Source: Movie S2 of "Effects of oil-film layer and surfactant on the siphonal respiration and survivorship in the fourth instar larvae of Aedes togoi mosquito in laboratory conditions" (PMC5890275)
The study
The authors treat water holding Aedes togoi larvae with an olive-oil film, a surfactant (Tween 20) or an impermeable membrane, and study larval survival and the working of the siphon, the larva's air tube. Its tip has a spiracle (air inlet) surrounded by three large lobes and two small ones.

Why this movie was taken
It is the live-animal part of the oil-film tests. A living larva is in a microtube of air-saturated distilled water with olive oil on top. The microscope is focused on the water-oil interface and films in top view. Greyscale, contrast-enhanced, no dye or fluorescent marker mentioned; single panel. Recorded at 1000 frames/s; the frames are also labelled "x 0.125", probably playback speed (unsure). The stated field of view is 1024 x 1024 µm, but the movie is widescreen, so its scale is uncertain. No clock or scale bar is visible in the frames supplied.

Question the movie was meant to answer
How do the siphon tip and its lobes behave at the oil-water interface?

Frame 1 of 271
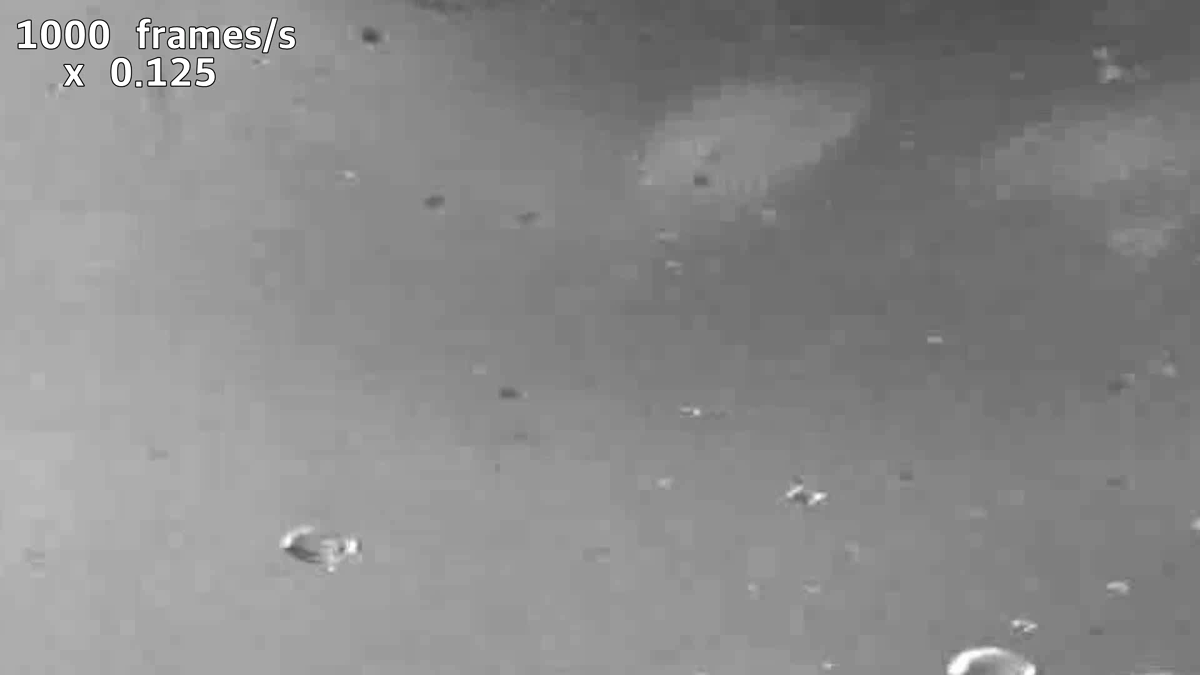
A fourth-instar mosquito larva lives in water but breathes air through its siphon, a stiff tube at the tail end that carries the two main tracheal trunks to a spiracle at its tip. Five lobes, three large and two small, guard that opening. In this species the lobes fold into a cone that seals the spiracle during a dive. When the tip reaches an air surface, surface tension pulls the water-repellent lobes apart into a triangle and exposes the spiracle (PMC5316934), so the larva can hang there while oxygen diffuses in.

Here olive oil replaces air above the water. The larva must meet a liquid that can wet water-repellent cuticle and may enter the tracheae, so the test is whether the lobes still open on contact, and what happens to the spiracle if they do. The water began saturated with air, so some oxygen can probably still enter through the body wall.

At this moment the siphon is not engaged with the interface: no lobes or spiracle can be identified in the focal plane, which holds only scattered specks and a few bright-rimmed bodies, probably droplets or bubbles. The larva is presumably submerged below. The blurred pale patches are probably lamp light mirrored by the interface and not parts of the body, so changes in their shape can report how the interface tilts.

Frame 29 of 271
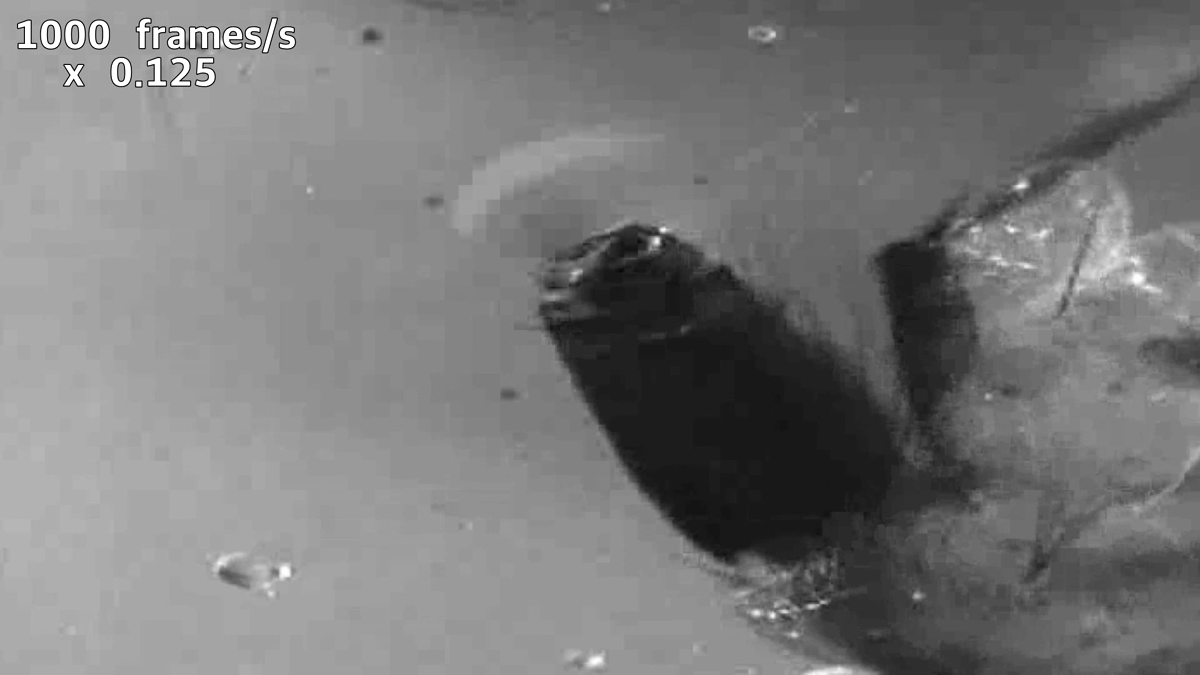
The larva has swung its tail up to the oil-water interface, bringing the breathing siphon toward a surface where it would normally find air. Abdominal muscles probably drive this stroke. The hind end enters first and pivots as it advances, and the siphon tip travels fast before slowing sharply, so the larva seems to be braking or meeting resistance at the interface.

The siphon is the dark, stiff, heavily sclerotised tube. The pale tissue beside it, edged by a second dark plate, is probably the anal segment and its saddle. At the tip, the lobes still form a blunt, creased cap, which fits the closed state that protects the tracheae underwater, but a narrow dark notch with a bright rim has just appeared at its crown. The cap may therefore be starting to part as it arrives; in air, this species' lobes already touch the surface slightly widened (PMC5316934).

A pale arc appears just ahead of the tip at the same time as the notch. It suggests that the tip has begun to deform the interface, though contact is not proven.

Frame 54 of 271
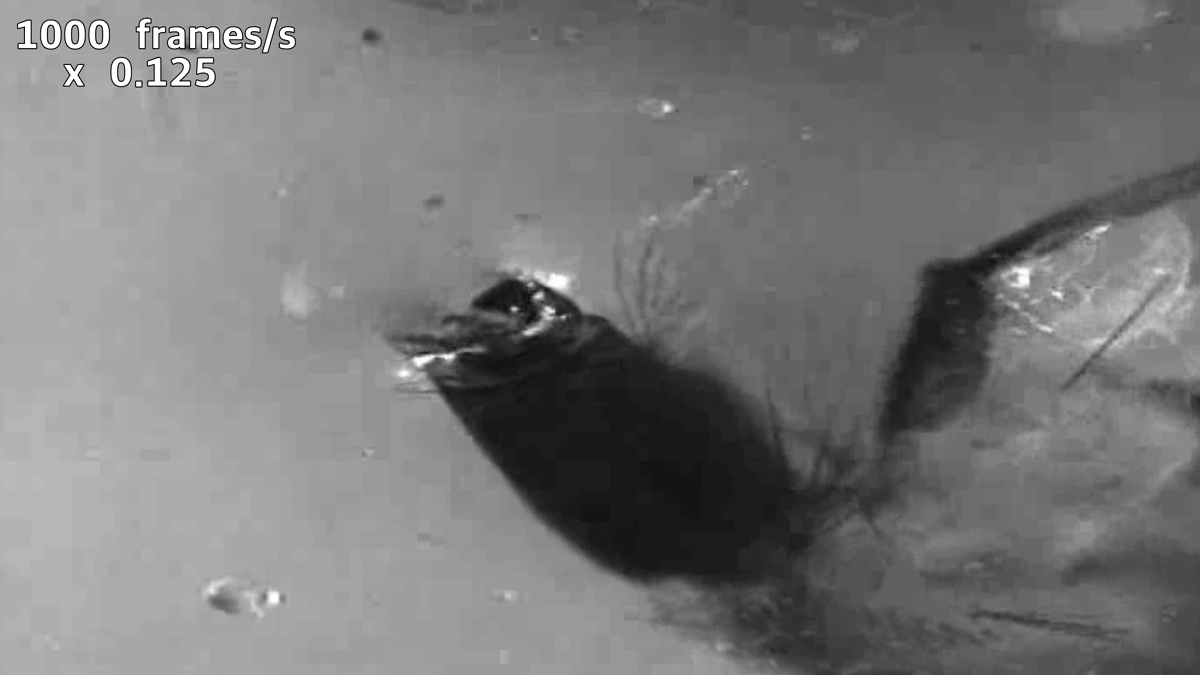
The siphon tip begins to open almost as soon as it arrives. Within the first few frames the blunt cap splits: a dark, peaked lobe lifts on one side, a frayed set of lobe edges splays out on the other, and a creased cleft forms between them. The shaft's outline hardly changes during this step, so real unfolding is more likely than a mere change of view.

The lobes then largely hold this shape while the siphon drifts slowly onward and swings away from the anal segment. The fast-then-steady course suits relaxing closer muscles, with interfacial tension pulling the lobe margins outward, but the movie cannot separate the two. Bright edges on the lobes probably mark a curved interface, making contact more likely than before. Opening seems incomplete, and neither the spiracle nor oil entry can be identified.

Branched hairs beside the shaft, probably the siphonal tuft, come into view, and the pale arc ahead shrinks to a spot, suggesting that the local surface deformation is changing.

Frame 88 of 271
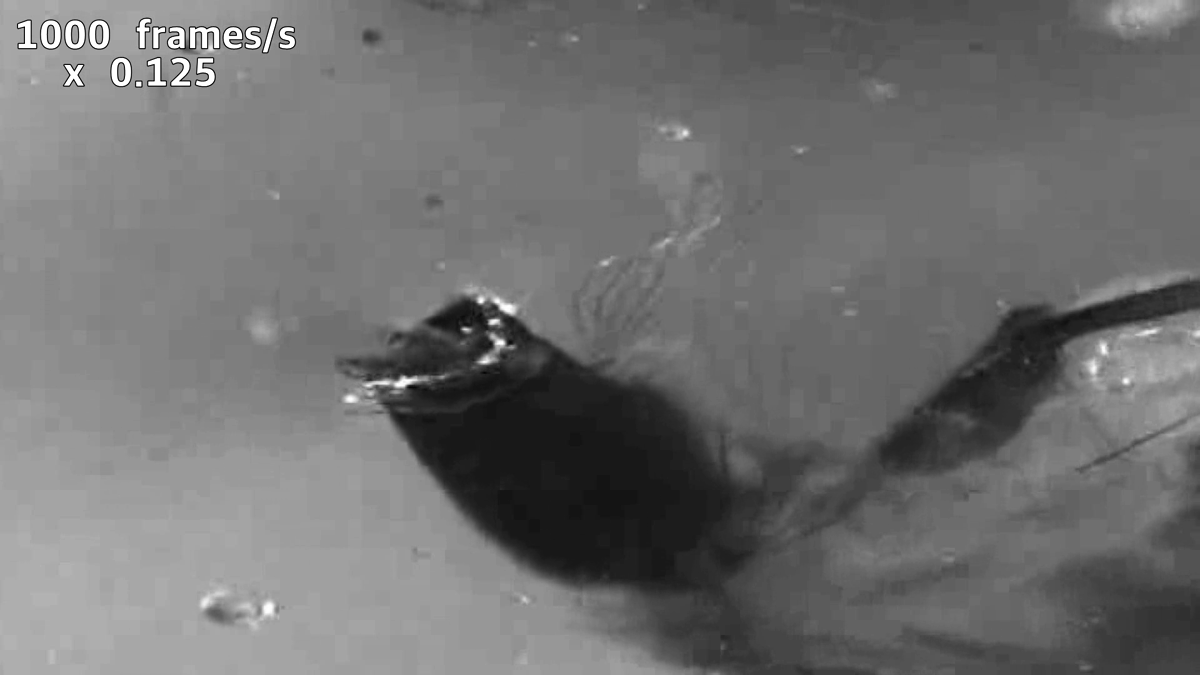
The larva is now adjusting its posture more than opening its siphon further. The anal segment turns steadily, quickest at first, and its dark saddle plate tilts from steeply angled to oblique while drawing away from the siphon. The soft tissue between the two looks drawn out, as expected where a flexible joint links stiff plates. Abdominal muscles probably drive this turn, though leftover momentum from the upstroke, or a siphon tip held at the interface while the body swings beneath it, could contribute.

The siphon still creeps forward, so its tip is not firmly anchored. Its shaft looks slightly shorter and more of the rim shows, suggesting that the tip is tilting up toward the interface. The lobes stay parted around a somewhat clearer cleft, but their outer span hardly changes, so that tilt could account for most of the difference. Their bright margins persist, and a broad shade gradually darkens ahead of them, by about a fifth. Both suggest that the tip remains in contact and is bending the interface over a widening area. The spiracle remains unidentified, and no oil can be seen entering.

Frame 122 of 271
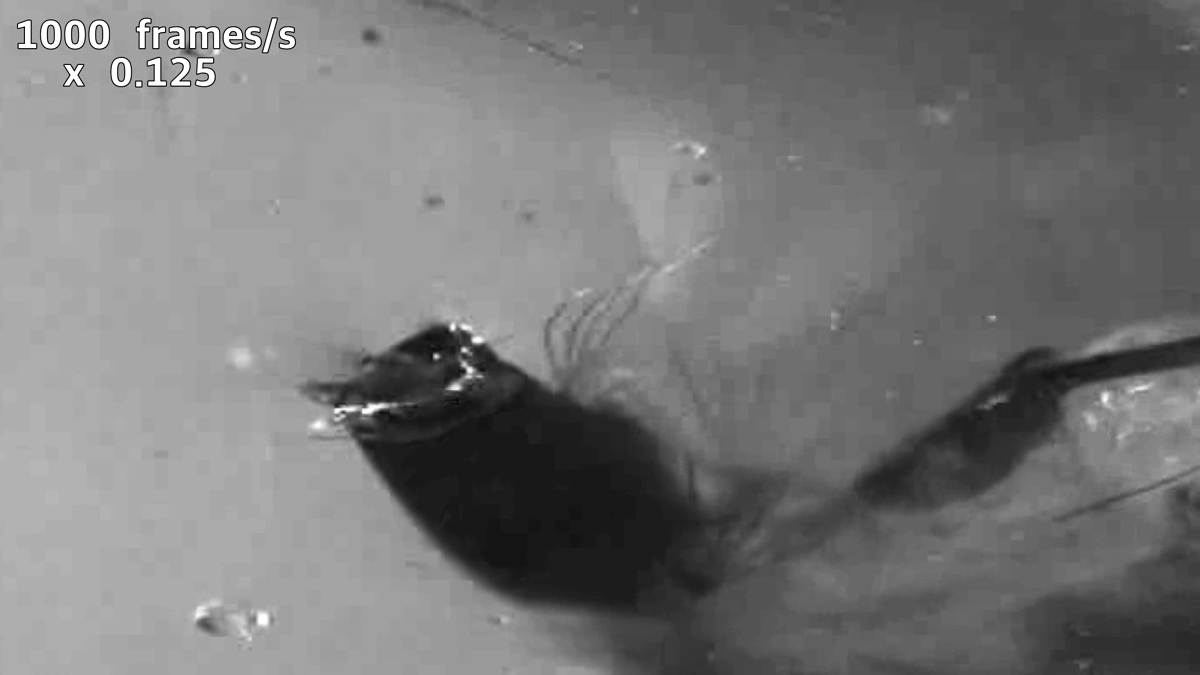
The siphon now holds its partly open state while the whole hind end drifts slowly. The siphon slides obliquely forward and the saddle moves more nearly sideways, so the two still draw apart slightly, but far less than before. The anal segment's turn, though still just visible, has slowed, so the postural adjustment is nearly over. The lobes keep the same cleft and bright margins throughout, as if muscle tone, cuticle stiffness and interfacial tension were close to balance. Neither further opening nor closure is visible.

The interface, by contrast, changes abruptly midway. The broad shade ahead of the lobes lifts within a few frames, and a pale wedge spreads beside the tips of the siphonal tuft. The interface has probably flattened ahead of the tip while still bending near the hairs, perhaps because a contact line slipped, although the siphon and lobes make no matching jump.

The tuft comes into sharper view, and its hair tips lag behind the moving siphon, leaving the hairs more drawn out. Their ends may be caught at the interface, though drag from the surrounding liquid would look similar.

The spiracle is still not identifiable, so the stable lobes cannot tell us whether oil has entered the tracheae.

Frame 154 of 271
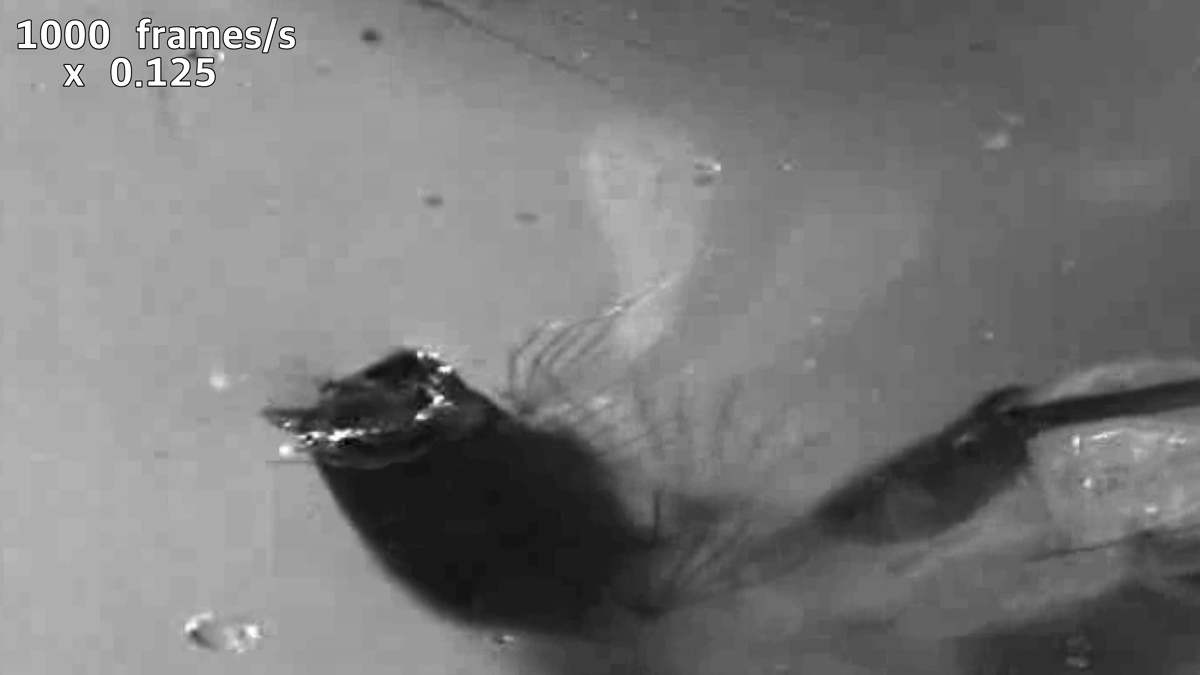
The larva is now mainly moving its hind end as a unit, with the siphon lobes held partly open. Siphon and anal segment barely advance at first, then drift faster in roughly the same direction. A push from body segments out of view, or recoil from the interface, could explain this renewed motion. The lobes travel with the shaft and keep their cleft and bright margins, so the drift neither pulls them wider nor triggers closure.

The siphonal tuft is drawn out further as its base outpaces its tips. The pale wedge beside those tips broadens and brightens, which strengthens the case that hairs and interface interact, although viscous drag remains possible. A speck ahead of the lobes and a droplet or bubble nearby drift the same way but less far, so the larva is probably dragging some surrounding liquid or interface along. A second fan of hairs near the siphon's base also sharpens, perhaps the paired tuft. Oil entry still cannot be judged.

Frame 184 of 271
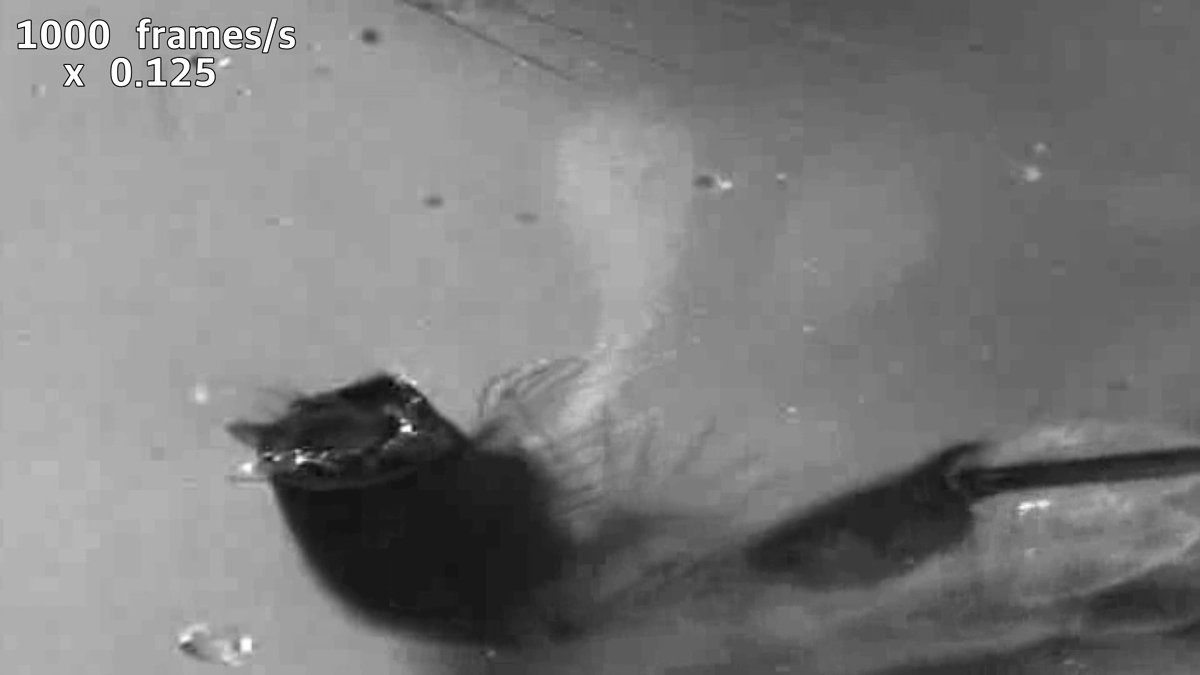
The larva is probably pivoting its siphon toward the upright hanging posture, presenting the tip more squarely to the interface. The shaft's base moves farther than its rim, so the tube looks shorter, and the hair fan near the base blurs while the lobes stay sharp. Together these suggest that the base is sinking or swinging below a tip held near the interface. The anal segment shifts with the siphon and flattens slightly, consistent with a movement of the whole hind end.

The lobes now frame a rounder, shallow cup, with fine projections clearer at its margin. Tilt alone could reveal this, so active spreading is not established. Bright margins persist, though they become patchier along one side.

The siphonal tuft's hairs now curl back nearer the shaft, their tips catching up with its movement. Some may have slipped free of the interface, or drag may simply have eased; permanent anchoring is unlikely. The cup's dark centre may contain the spiracle, but oil entry remains unresolved.

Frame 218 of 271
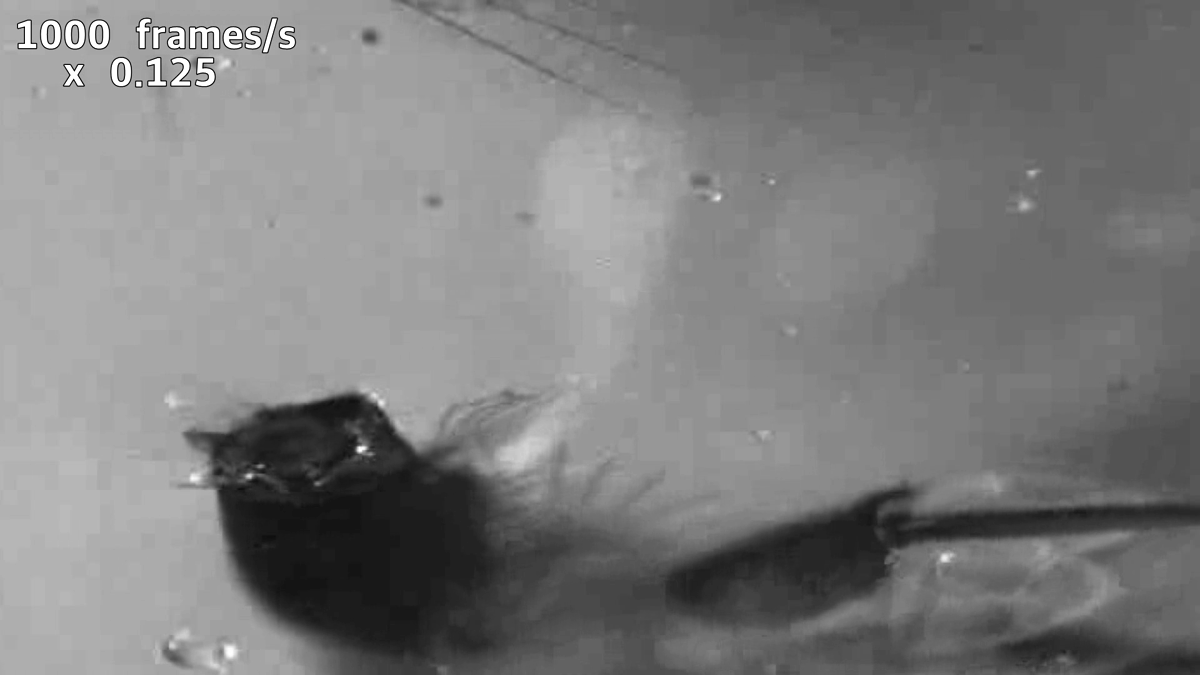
The larva keeps pivoting its siphon toward the upright pose while the lobes stay parted, so it shows no sign of rejecting the oil surface. The shaft's base and the anal segment travel about twice as far as the rim, at a fairly steady pace. The shaft therefore stands more upright beneath the cup, strengthening the idea of a tip partly restrained at the interface while the body swings below.

The lobes' near margin changes from a nearly continuous bright line to separate scalloped arcs. The contact line may be settling into gaps between lobes, although tilt could produce this too. A faint rounded recess shows inside the cup, possibly the spiracular area; oil entry is still unproven.

The siphonal tuft bunches and straightens again, beside a brightening patch, suggesting renewed pull from the interface or drag. I would refine the earlier anatomy: the pale, outlined lobes beyond the saddle are probably anal papillae, known ion-exchange organs, and the dark rod a caudal hair bundle.

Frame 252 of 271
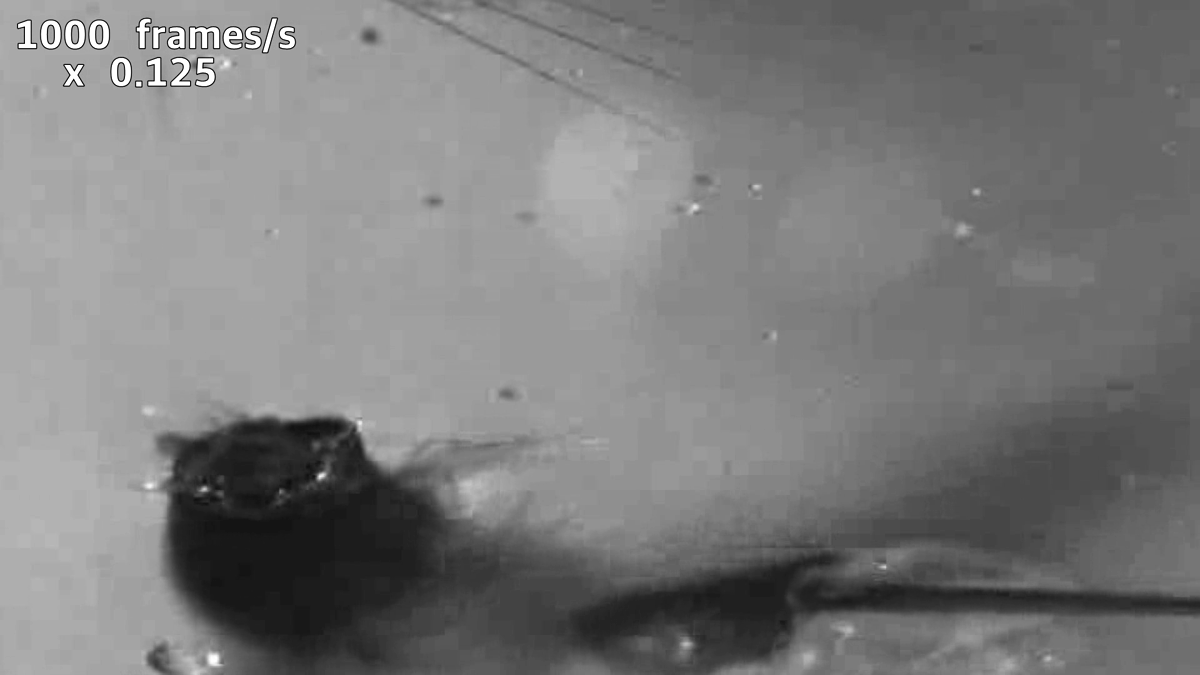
The larva comes close to rest beneath the interface: its body swing slows late in this interval while the lobes stay parted. The anal segment moves about two and a half times as far as the siphon rim and tilts closer to level before slowing. The shaft's side keeps shortening beneath the cup and the basal hairs blur away, fitting a base that continues to swing below a partly restrained tip. A broad, out-of-focus shadow also deepens behind the anal segment, probably more of the abdomen coming beneath the interface.

The lobes now form a more even ring, and the bright margin breaks into separate beads, as if the interface touches them at discrete points. The ring's long span is almost what it was soon after opening, so tilt probably explains most of its rounder look and further active opening is not shown. The recess inside is no clearer, leaving the spiracle and oil entry unresolved.

The siphonal tuft straightens outward again as the siphon moves away, yet the pale trail beyond its tips fades early, leaving a rounded patch. The interface there has probably relaxed even though the hairs remain extended, so viscous drag is a stronger rival to surface anchoring.

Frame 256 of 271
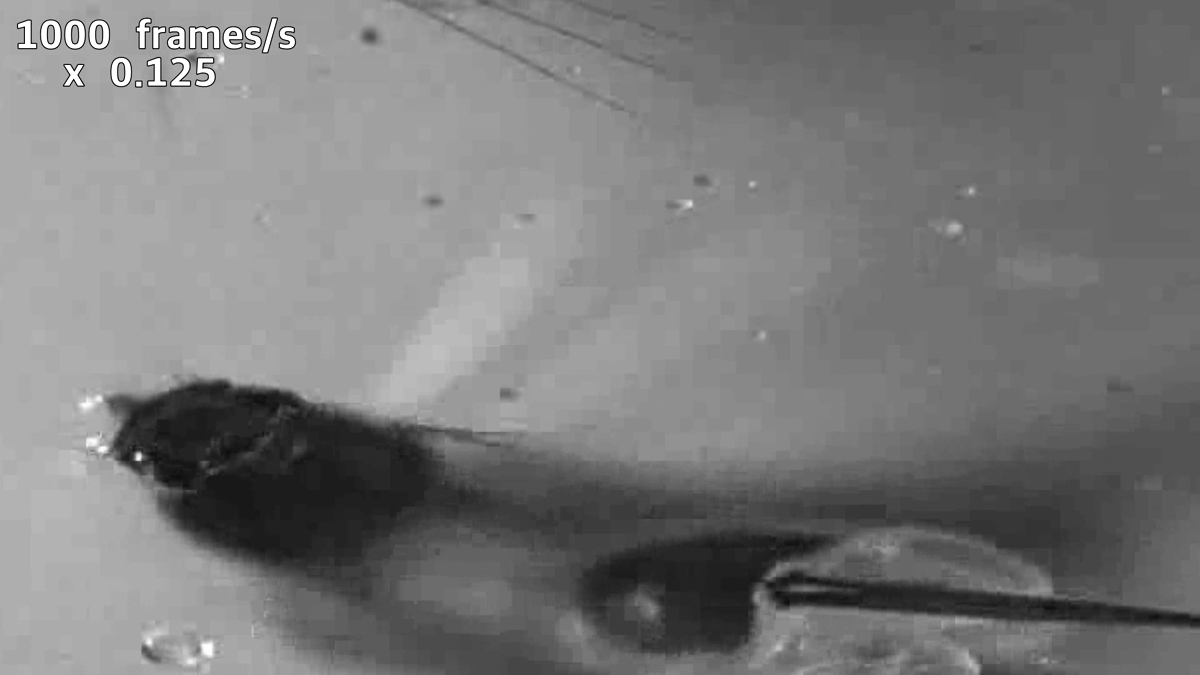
The larva abruptly abandons its near-still, upright pose and swings the siphon back toward horizontal. Movement is slight at first, then quick and sustained. The shaft's base shifts farther than the rim and a long oblique side of the tube comes into view, while more of the saddle appears as the anal segment rolls. This sudden start suggests a fresh abdominal muscle contraction, though release of interfacial tension could contribute.

The tip also slides forward, so any hold on it is weak. The interface responds: glints gather at the leading lobe, the near margin's beads merge into a thin line, and the rounded pale patch stretches suddenly into a streak reaching the siphonal tuft, then shortens. The interface is probably bending or creasing as the tail pulls on it.

The lobes' cup keeps almost the same long span and looks only somewhat narrower from the side by the end, which tilt could explain. In air, this species likewise starts its dive by shifting the tip while the lobes stay spread (PMC5316934). Neither lobe closure, detachment nor oil entry is established.

